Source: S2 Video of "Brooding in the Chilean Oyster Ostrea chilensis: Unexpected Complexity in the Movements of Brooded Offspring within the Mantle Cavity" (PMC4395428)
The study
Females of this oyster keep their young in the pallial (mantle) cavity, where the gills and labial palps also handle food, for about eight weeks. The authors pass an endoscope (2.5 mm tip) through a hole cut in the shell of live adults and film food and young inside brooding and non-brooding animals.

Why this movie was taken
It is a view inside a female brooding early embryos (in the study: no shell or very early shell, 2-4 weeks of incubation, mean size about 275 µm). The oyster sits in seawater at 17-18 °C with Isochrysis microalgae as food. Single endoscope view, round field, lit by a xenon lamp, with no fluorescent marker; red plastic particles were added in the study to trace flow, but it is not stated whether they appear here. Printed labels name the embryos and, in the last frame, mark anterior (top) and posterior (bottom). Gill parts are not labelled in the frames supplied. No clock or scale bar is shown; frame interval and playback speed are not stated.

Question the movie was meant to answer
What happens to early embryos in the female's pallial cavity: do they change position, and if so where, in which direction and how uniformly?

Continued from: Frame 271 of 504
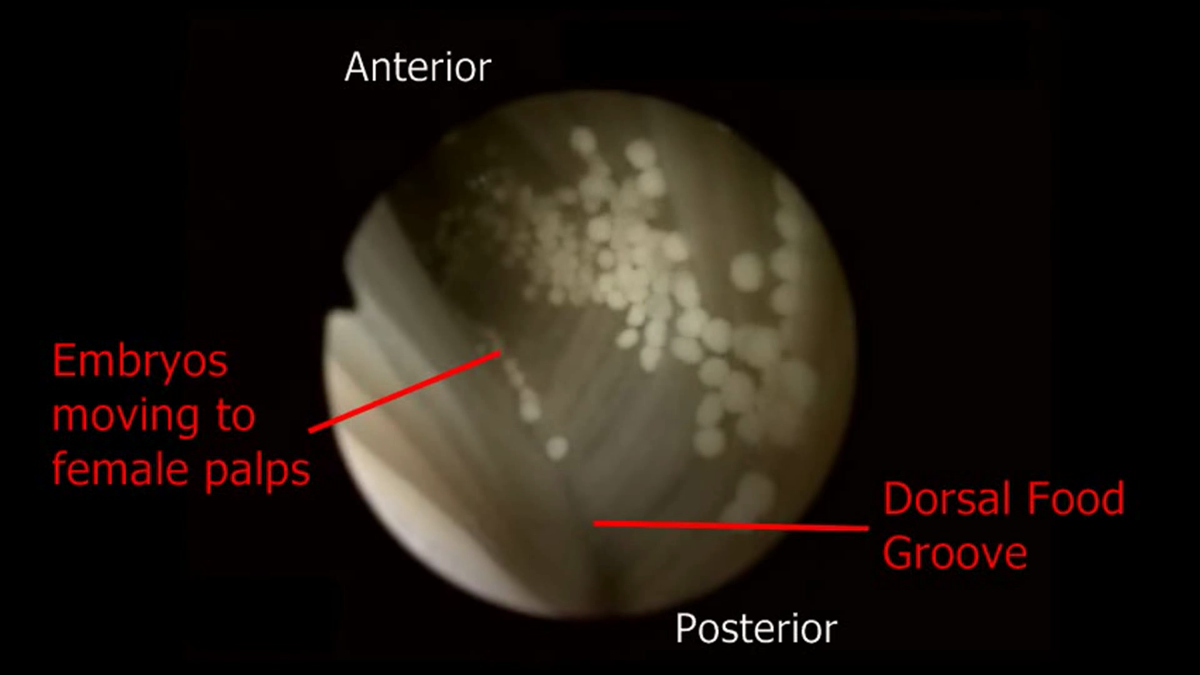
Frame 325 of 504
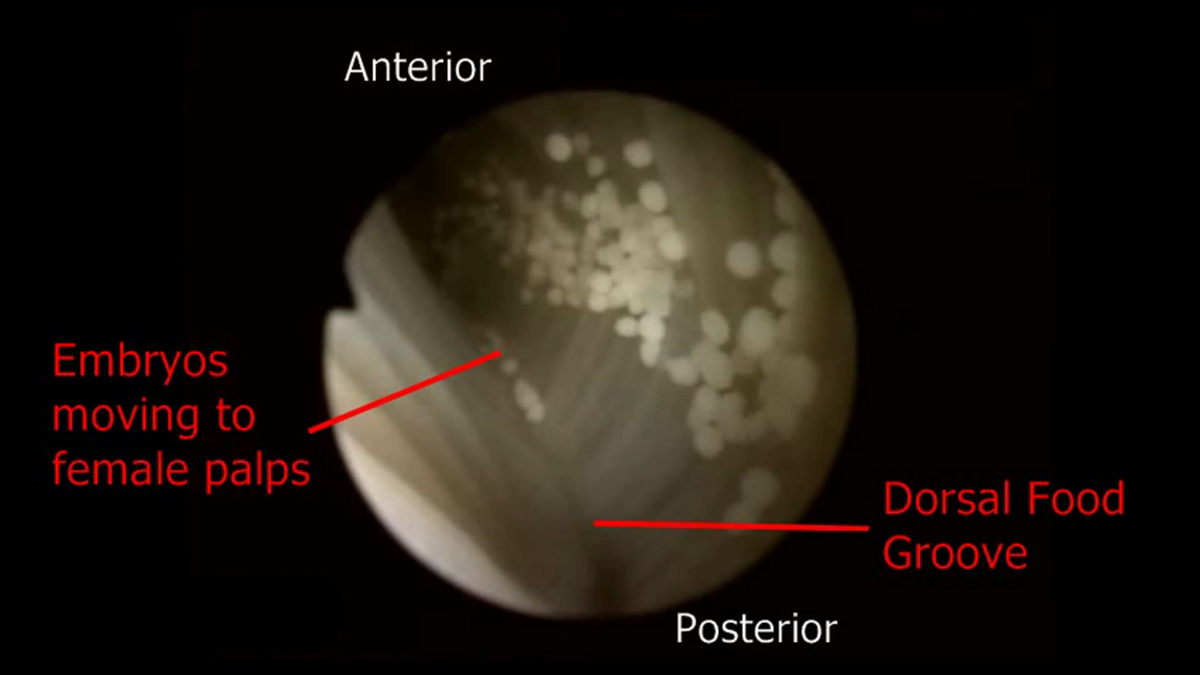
The mother is still sending embryos anteriorward along the dorsal food groove, but not all at one speed. The straggler advances steadily by a little over two diameters while the embryo ahead gains less than one, so it catches up and now appears to touch it. Foreshortening with depth alone would hardly close the gap completely, which strengthens the case for loosely suspended travel over a fixed strand. The leader may be slowed by the groove wall or by embryos ahead. Still none enters behind.

On the group's far side, an embryo leaves the group's edge and slides posteriorward about one diameter into the clump beyond. The hindmost embryo at the clump's near edge, the former leader of the emerged pair, barely moves, so new arrivals pack in behind it, supporting crowding or slack flow as the cause of the stalls. Farther out, embryos creep anteriorward by a fraction of a diameter. The opposed traffic therefore persists, probably driven by differing ciliary currents, while the central group's lower tip holds its place.

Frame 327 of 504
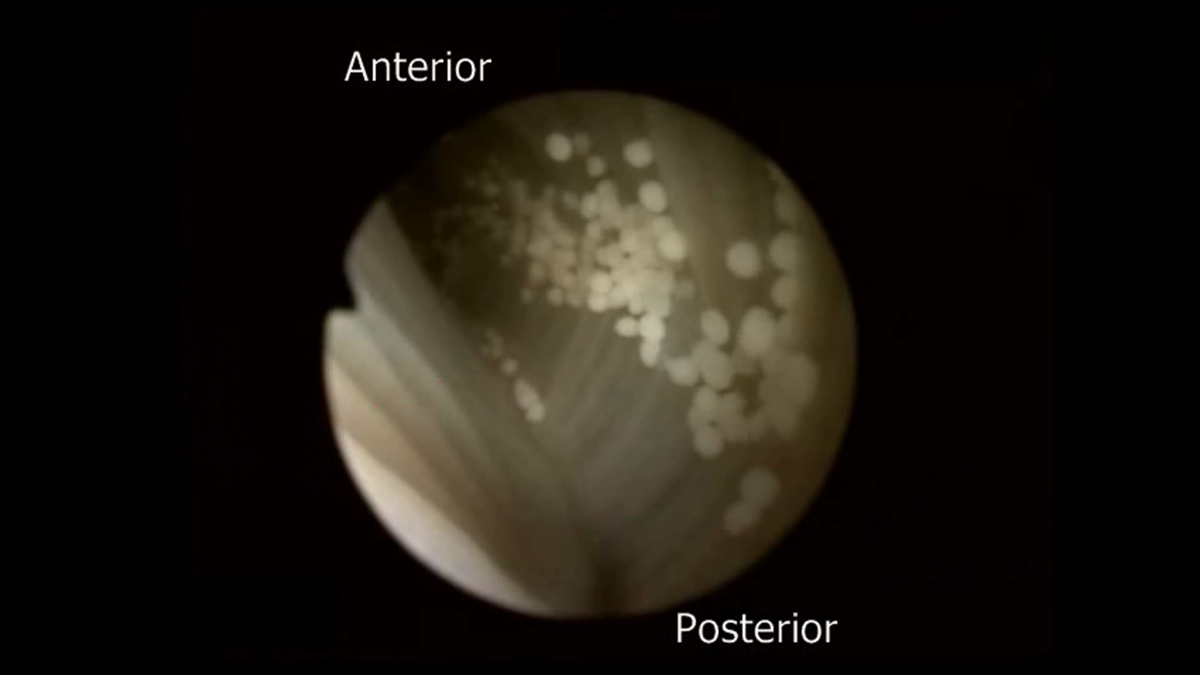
The brooding system did not visibly change, and this pair of frames cannot say more. The file in the dorsal food groove, the loose group with its lower tip, and the clump on the group's far side all sit in exactly the same places, because playback appears to hold one endoscope picture here while the labels vanish. The stillness is therefore no evidence about the mother's muscles or cilia.

With the labels gone, the groove's remaining traffic is easier to see. The straggler still appears to touch the embryo ahead, but a small gap seems to separate this pair from the next embryo forward. A head-to-tail jam therefore looks less likely as the reason the leader slowed; drag against the groove wall or a locally weaker current is probably a better guess. Only a handful of embryos can now be made out in the groove, against about a dozen at the start, which fits onward travel without replacement from behind, though the deepest ones may simply be lost in the dim light.

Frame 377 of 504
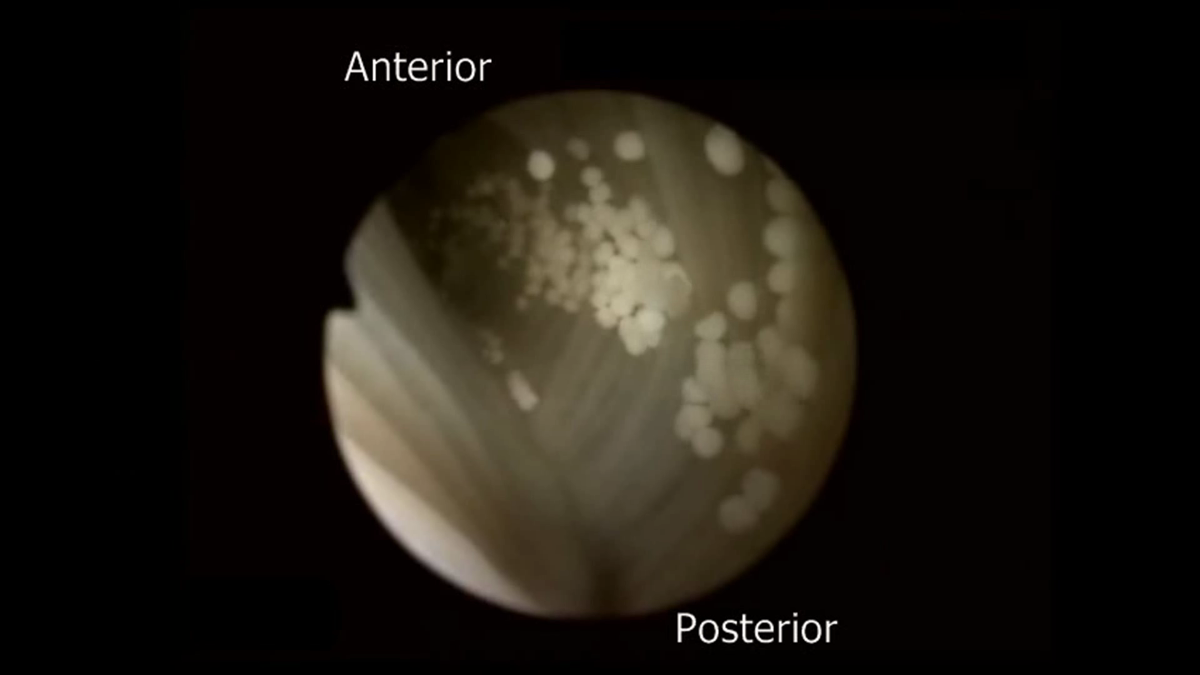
The mother's cavity keeps returning embryos toward the posterior as well as exporting them. A nearby embryo enters from the anterior edge of the view, beyond the central group, and slides posteriorward by more than a diameter before slowing almost to a halt. Below it, a lone embryo moves the same way by about a diameter toward the clump, while the row along the far margin edges anteriorward. Off the group's anterior end, an embryo that had drifted anteriorward from the group's tip swings toward the groove and turns back posteriorward by about a diameter. Embryos can therefore arrive from the anterior and reverse there, consistent with recirculation, though the newcomer's earlier path is unseen.

Embryos on the central group's far side also slide posteriorward, and its projecting tip bunches into a rounder edge, so that tip was only loosely held. Weak currents probably press touching embryos together there. The clump's hindmost embryo still barely moves as others crowd behind it.

In the dorsal groove, the former straggler and its neighbour advance together by under one diameter. Contact has probably made them share a pace, still with no follower visible.

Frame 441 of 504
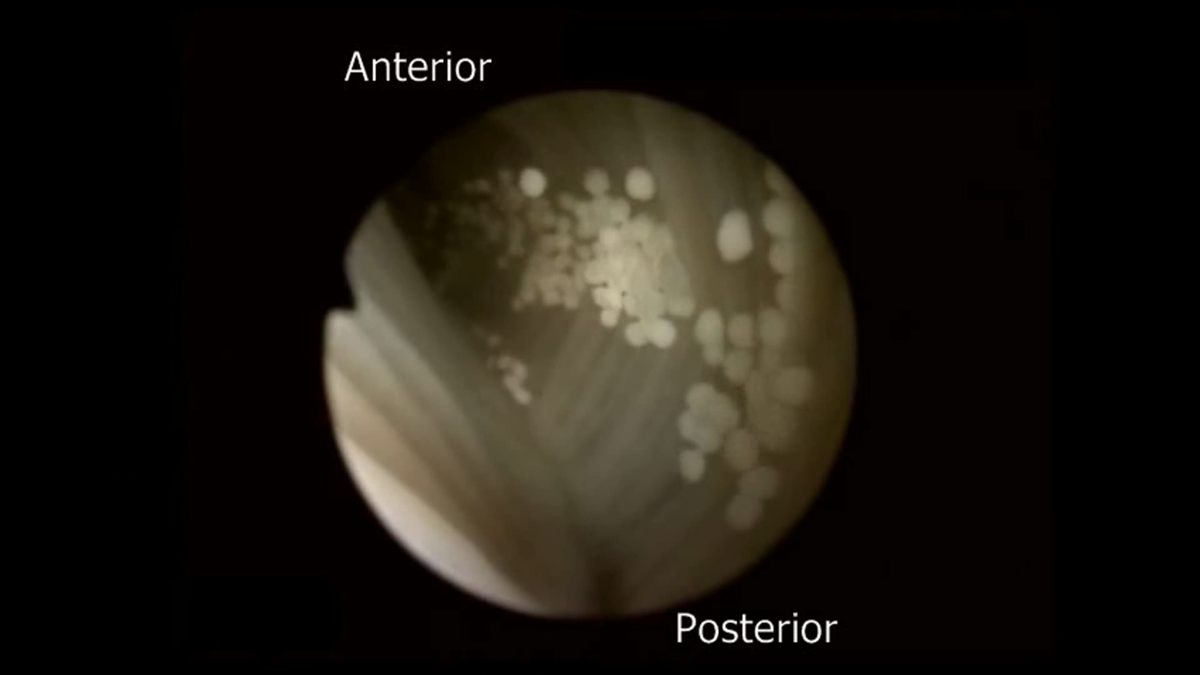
The mother is returning more embryos posteriorward while traffic in her dorsal groove slows. The nearby embryo that had almost halted first turns in place, then slides posteriorward by nearly two diameters. Turning before travelling suggests it left slack water for a shearing current between surfaces, though its own ciliary beating could contribute. Three embryos anterior to the central group also move back toward it by roughly a diameter, while the row along the far margin creeps anteriorward by about half. The one nearest the groove is the embryo that earlier drifted anteriorward off the group's tip and swung toward the groove, so one embryo has now been followed through most of a small loop. That makes local recirculation more than an inference from opposed flows.

The far-side clump is not simply packing: its rear members swing around one another and trail posteriorward as a gap opens ahead of them, so contacts are loose and reversible.

In the groove, the rearmost embryo advances only a fraction of a diameter, and the pair becomes a staggered chain with embryos ahead. Crowding there now looks likelier than I allowed when I discounted a jam.

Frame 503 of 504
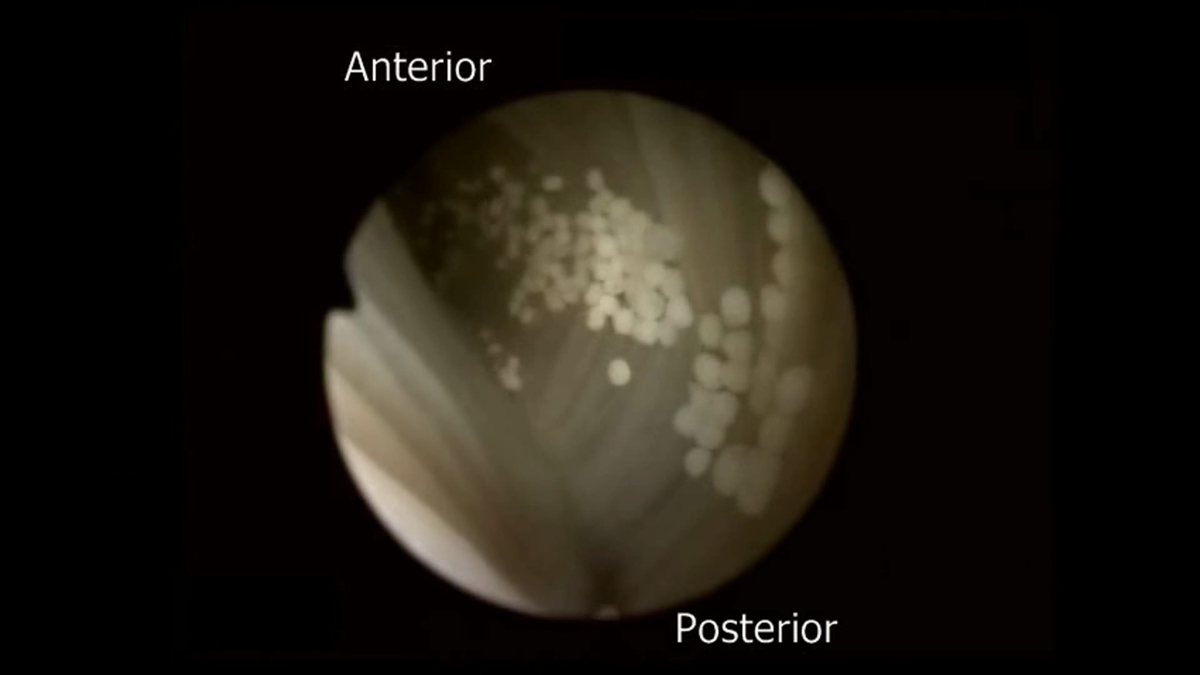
The mother is sweeping one embryo posteriorward past the central group while others join it. The embryo nearest the groove, which had looped around the group's anterior end, barely moves at first, then crosses the group's face, speeding up to about a third of a diameter per frame midway. It emerges over bare gill surface and slows almost to a stop, having covered about eight diameters. It neither joins the group nor drags neighbours along, and its path cuts obliquely across the gill's ridges, so it probably rides a faster water layer nearer the endoscope rather than being carried on the filament surface. Its two companions meanwhile merge into the group's anterior edge.

The nearby embryo on the far side also slides posteriorward and looks smaller as it joins the head of the clump, probably sinking deeper, while the far-margin row still edges anteriorward. In the dorsal groove, the rear chain gains about one diameter anteriorward, so crowding has not stopped export. Just before the end a new embryo appears at the groove's posterior entry, the first follower since the straggler, so the groove is being resupplied from farther back.

Embryos thus do change position, but unevenly: anteriorward in the groove, both ways elsewhere. One embryo's path from the group's anterior tip, round and back across the group, shows local recirculation, though not a closed circuit through the groove.

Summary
This brooding oyster appears to handle her embryos with the same ciliated gill surfaces and currents that handle food. Times are frame numbers, since no clock is shown. At frame 1 the brood is a loose group over the gill, with about a dozen embryos in single file along a fold that the authors label the dorsal food groove by frame 207. From frame 1 to 503 the file travels anteriorward while the fold stays still. The straggler first drops back a little, then catches its neighbour by frame 325. Only a few embryos remain visible by frame 327, and a new one enters the groove from behind at about frame 490. On the group's far side, embryos move both ways at once by frame 159, and some crowd, stall and separate again. One embryo drifts anteriorward off the group's tip (frames 105 to 200), swings toward the groove, turns back, and crosses the group posteriorward between about frames 453 and 503. The group keeps its place while its members rearrange. Cilia probably drive most of this, directly or through water currents, but neither cilia nor flow is resolved.

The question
The movie answers most of it. Embryos clearly do change position. In the dorsal groove they move only anteriorward, in order but not all at one speed (frames 1, 95, 201, 325, 503). Elsewhere movement is uneven: posteriorward and anteriorward neighbours coexist (frames 159, 199, 271), the far-margin row creeps anteriorward, and the central group mostly stays (compare frames 95 and 503). Direction is therefore clear within this view, using the printed axis, and one embryo's looping path shows local recirculation. The movie does not show embryos reaching the palps, leaving the group for the groove or closing a circuit through it. The authors' companion clip S4 shows this same view, overlapping the end of this movie and running on, and labels a micro-circulation cycle: embryos going to the palps, falling to the dorsal groove, re-attaching to the lamella and moving to the ventral groove. Real speeds, the driving force and the rest of the cavity remain unknown here.

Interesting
1. Groove embryos may travel unbound by mucus. The straggler's gap widens from about two to three diameters (frames 89 to 199), then closes completely (by 325), suggesting suspension in a slurry. Moderately sure; foreshortening contributes. Test with mucus staining and simultaneous tracking of embryos and tracer particles.

2. A second route may run along the far margin, where embryos align and creep anteriorward (frames 201, 377, 503). S4 labels embryos on this side as moving to the ventral groove, so the row may be on that path. The drift is clear; that these embryos are on a ciliated tract is a guess. Test by moving the endoscope to identify the margin and by mapping its cilia.

3. The central group may be a leaky retention zone. It persists while members shuffle, and the embryo that left its anterior tip passes back across it and stops just beyond (frames 453 to 503); in S4 the group's lower tip then reaches that embryo and touches it again. Slack or converging flow between faster layers could hold early embryos within the brood while exchanging individuals. Low to moderate confidence; weak adhesion is an alternative. Test with three-dimensional flow mapping, embryo-sized inert beads, and reversible slowing of gill cilia, comparing bead and embryo retention.

